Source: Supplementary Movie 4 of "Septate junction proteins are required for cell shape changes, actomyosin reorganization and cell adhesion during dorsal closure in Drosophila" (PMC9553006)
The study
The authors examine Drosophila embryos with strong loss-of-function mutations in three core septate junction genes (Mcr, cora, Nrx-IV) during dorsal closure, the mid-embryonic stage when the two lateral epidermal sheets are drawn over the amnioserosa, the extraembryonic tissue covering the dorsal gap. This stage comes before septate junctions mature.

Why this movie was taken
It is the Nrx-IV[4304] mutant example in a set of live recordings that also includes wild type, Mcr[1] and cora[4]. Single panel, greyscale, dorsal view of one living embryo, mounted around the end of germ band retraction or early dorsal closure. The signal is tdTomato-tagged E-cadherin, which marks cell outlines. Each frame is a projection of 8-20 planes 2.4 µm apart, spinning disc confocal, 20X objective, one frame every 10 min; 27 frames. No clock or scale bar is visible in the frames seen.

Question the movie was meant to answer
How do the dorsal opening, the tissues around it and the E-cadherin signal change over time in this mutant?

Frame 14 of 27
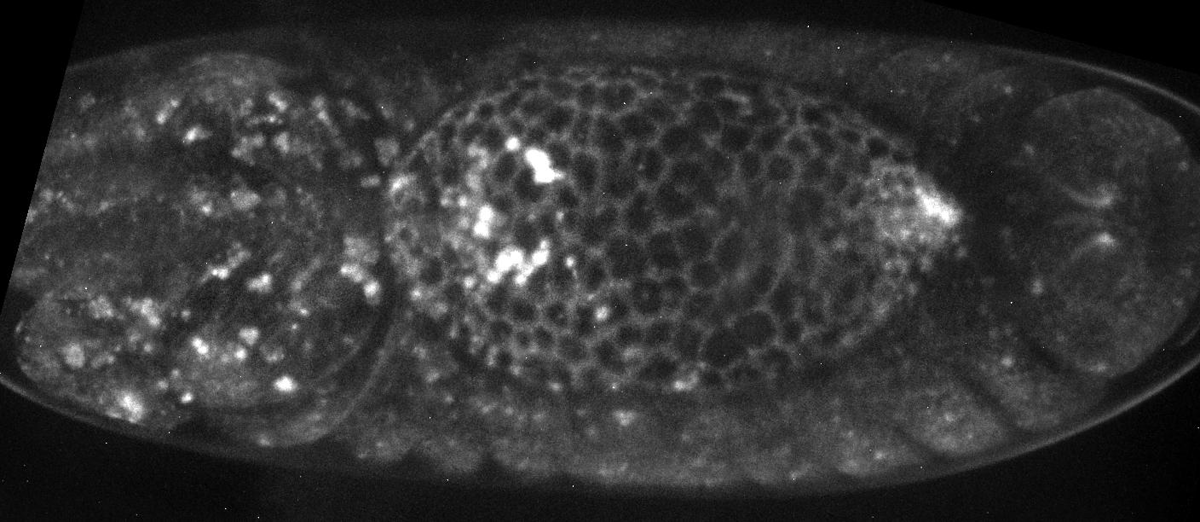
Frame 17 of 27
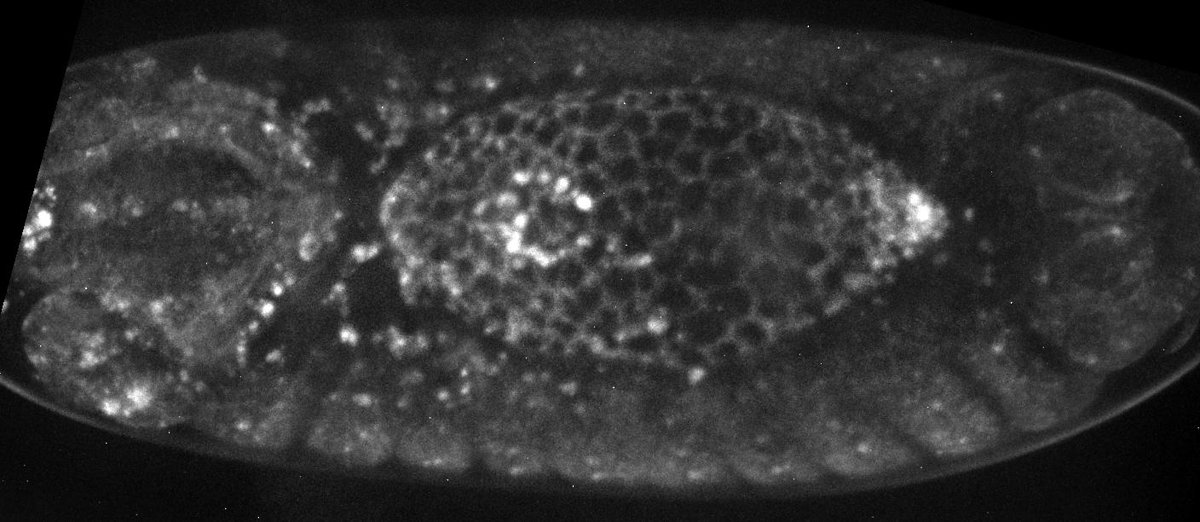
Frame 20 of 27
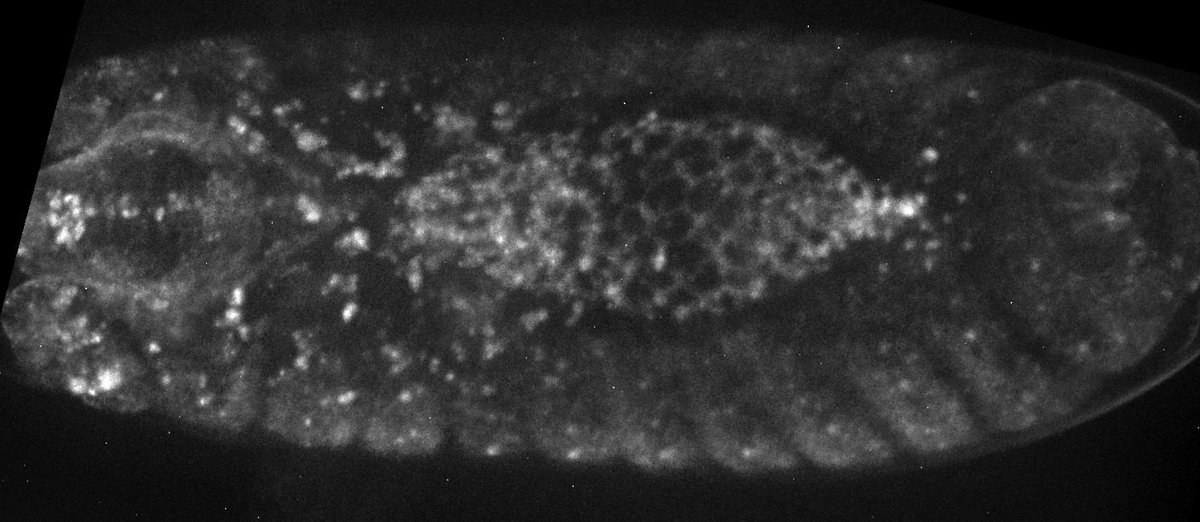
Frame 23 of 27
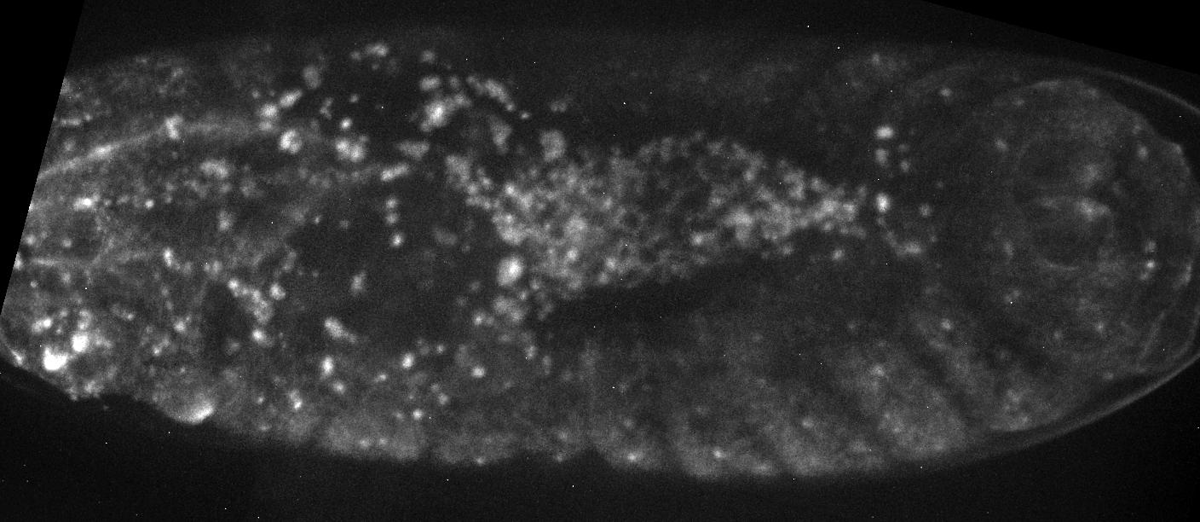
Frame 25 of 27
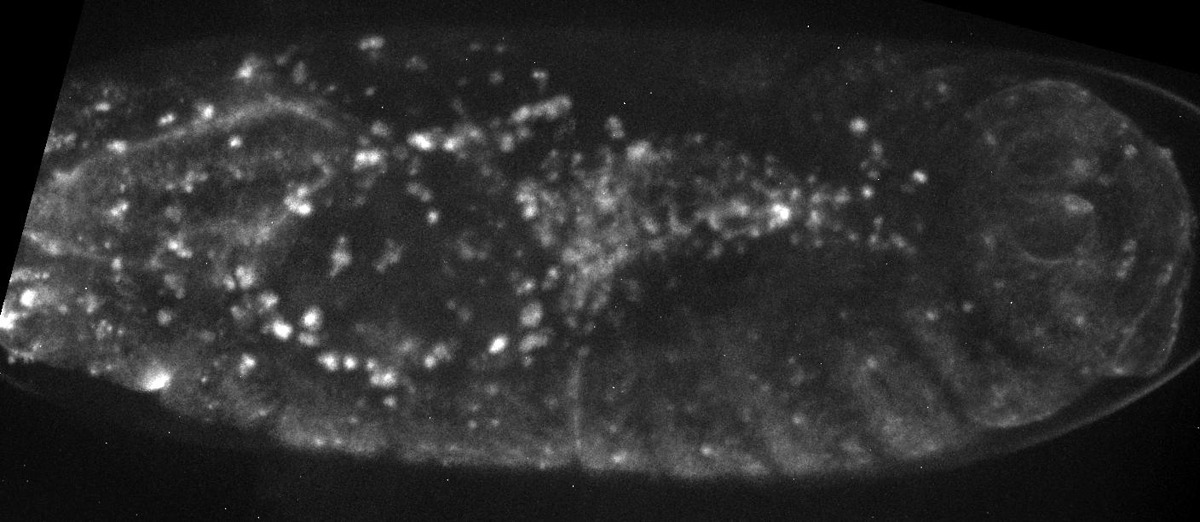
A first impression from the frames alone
Cell collapse spreads tailward from the free front edge. Seen: after the gap opens, the head-end cells become small, crowded and blurred (frames 18-20), while mid-sheet cells keep large clear polygons. The crowded zone then takes over more of the sheet until only a small patch of polygons is left at frames 22-23. Inference: losing anterior anchorage may let cells contract without resistance, and the unloading may pass from row to row. That would make the collapse a response to lost tension and not a uniform death programme. Sinking or folding of the free end could look similar.

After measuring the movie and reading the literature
Torn amnioserosa crowds inward from both ends
In one mutant fly embryo whose amnioserosa tears loose at the head end, the crowded zone does advance into the clear middle of the sheet from the torn end, but by about the same amount as from the tail end, so the movie does not show a wave started by the tear.

The tests that would settle this could not be run: cell-by-cell areas (segmentation failed), tension, myosin or caspase signals, and an attached Nrx-IV embryo. What follows is one embryo.

During dorsal closure the amnioserosa shrinks and is taken under the epidermis. Here its front separates from the head at about frames 16-17. The first reader saw head-end cells crowd and blur, saw the crowding take over the clear middle, and proposed that lost anchorage sends contraction tailward row by row.

The crowding is real. The front third turns hazy between frames 17 and 19, and by frames 22-24 only a central patch of polygons remains. Some tailward spread is also real, but it is not special to the torn end. In the image, the clear patch loses 12 px at its head edge and 82 px at its tail edge from frame 17 to 21. That contrast is misleading, because the tissue is moving headward. When tissue points are followed, the head edge has taken in about 41 px of tissue and the tail edge about 43 px. The match at the front is weak and the edges are noisy: one tail-edge jump before the tear is about 94 px, and frame 19 is an outlier at the head. I therefore claim only rough equality, not a lead for either end.

Timing gives mixed evidence. Crowding follows the gap by one or two frames, which favours an effect of the tear. But it comes before the tip visibly retreats at frame 20, and intake of tissue at the head is finished by frame 21, before the fastest retreat.

A two-ended pattern also occurs without this tear. The attached Mcr sheet is brighter at both ends for ten frames, and wild type has small hazy front cells, a bright tail and a clear middle that lasts longest, although its brightness profile is raised clearly only at the tail. Cora is unclear. In wild type, delaminations are reported mostly in the anterior half and at the posterior canthi, and caspase activity posterior, then anterior, then everywhere (PMC12402285). The source paper reports the anterior tear, apparently in this embryo, and fading amnioserosa E-cadherin.

My reading, about 60%, is ordinary end-first disassembly carried through the tear, with bunching of the released front. A tear-driven wave is about 15%. Sinking, focus, fading cadherin and bright bodies may exaggerate the crowding. The cause is untested.

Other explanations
1. Unloading passing row by row from the free edge: about 15%. For: gap at f16-17, then crowding at f18-19; head edge advances about 41 px through tissue by f21. Against: equal intake at the tail; the whole front third blurs within about 20 min; intake stops while the tip retreats fastest. Untested: row order at cell level, tension.

2. Front third sinking, folding or leaving focus so that it looks crowded: about 35% as a contributor (not exclusive). For: haze, low-NA projections, hazy front in wild type too, brightness step at f20. Against: some small outlines still visible at f18.

3. Apoptosis or delamination biased to the ends: plausible contributor; published bias and crumbs-mutant detachment with premature apoptosis. No reporter here.

4. Fading E-cadherin, so outlines are lost without cells shrinking: contributor; reported in the source paper.

5. Bright round bodies dispersing under the front: contributor; the ring at x 480-600 breaks up between f17 and f19.

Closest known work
Nearest: PMC12402285 (opened at passages). Wild-type amnioserosa delaminates mostly in the anterior half and at the posterior canthi; caspase sensor active posterior first, then anterior, then whole tissue. Same: ends first, middle last. Differs: intact wild type with a death reporter. Left as new: only that the same order is seen in one torn Nrx-IV embryo.

PMC9553006 (source, opened): anterior tear and E-cadherin loss, apparently this embryo; order of crowding not described.

PMC4718732 (opened at passages): crumbs FERM-motif mutants lose amnioserosa adhesion, with detachment and premature apoptosis; different gene, earlier stage.

PMC3208594 (opened): E-cadherin patterning in closure; nothing on order of collapse in passages read.

Abstracts only: PMC4656187, PMC3997421.

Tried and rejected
My own first reading, that the patch is lost mostly from the tail side, was withdrawn: it held in image coordinates (82 against 12 px) but not once tissue motion was followed (about 43 against 41 px). I also dropped the shortening of the front zone (211 to 99 px) as evidence, since a zone can shorten by compaction while taking in new tissue. Watershed areas, blob counts (24) and texture contrast (37, failed its positive control) were rejected. One script crashed. Searches found no report of a collapse wave after front detachment; not an exhaustive search.

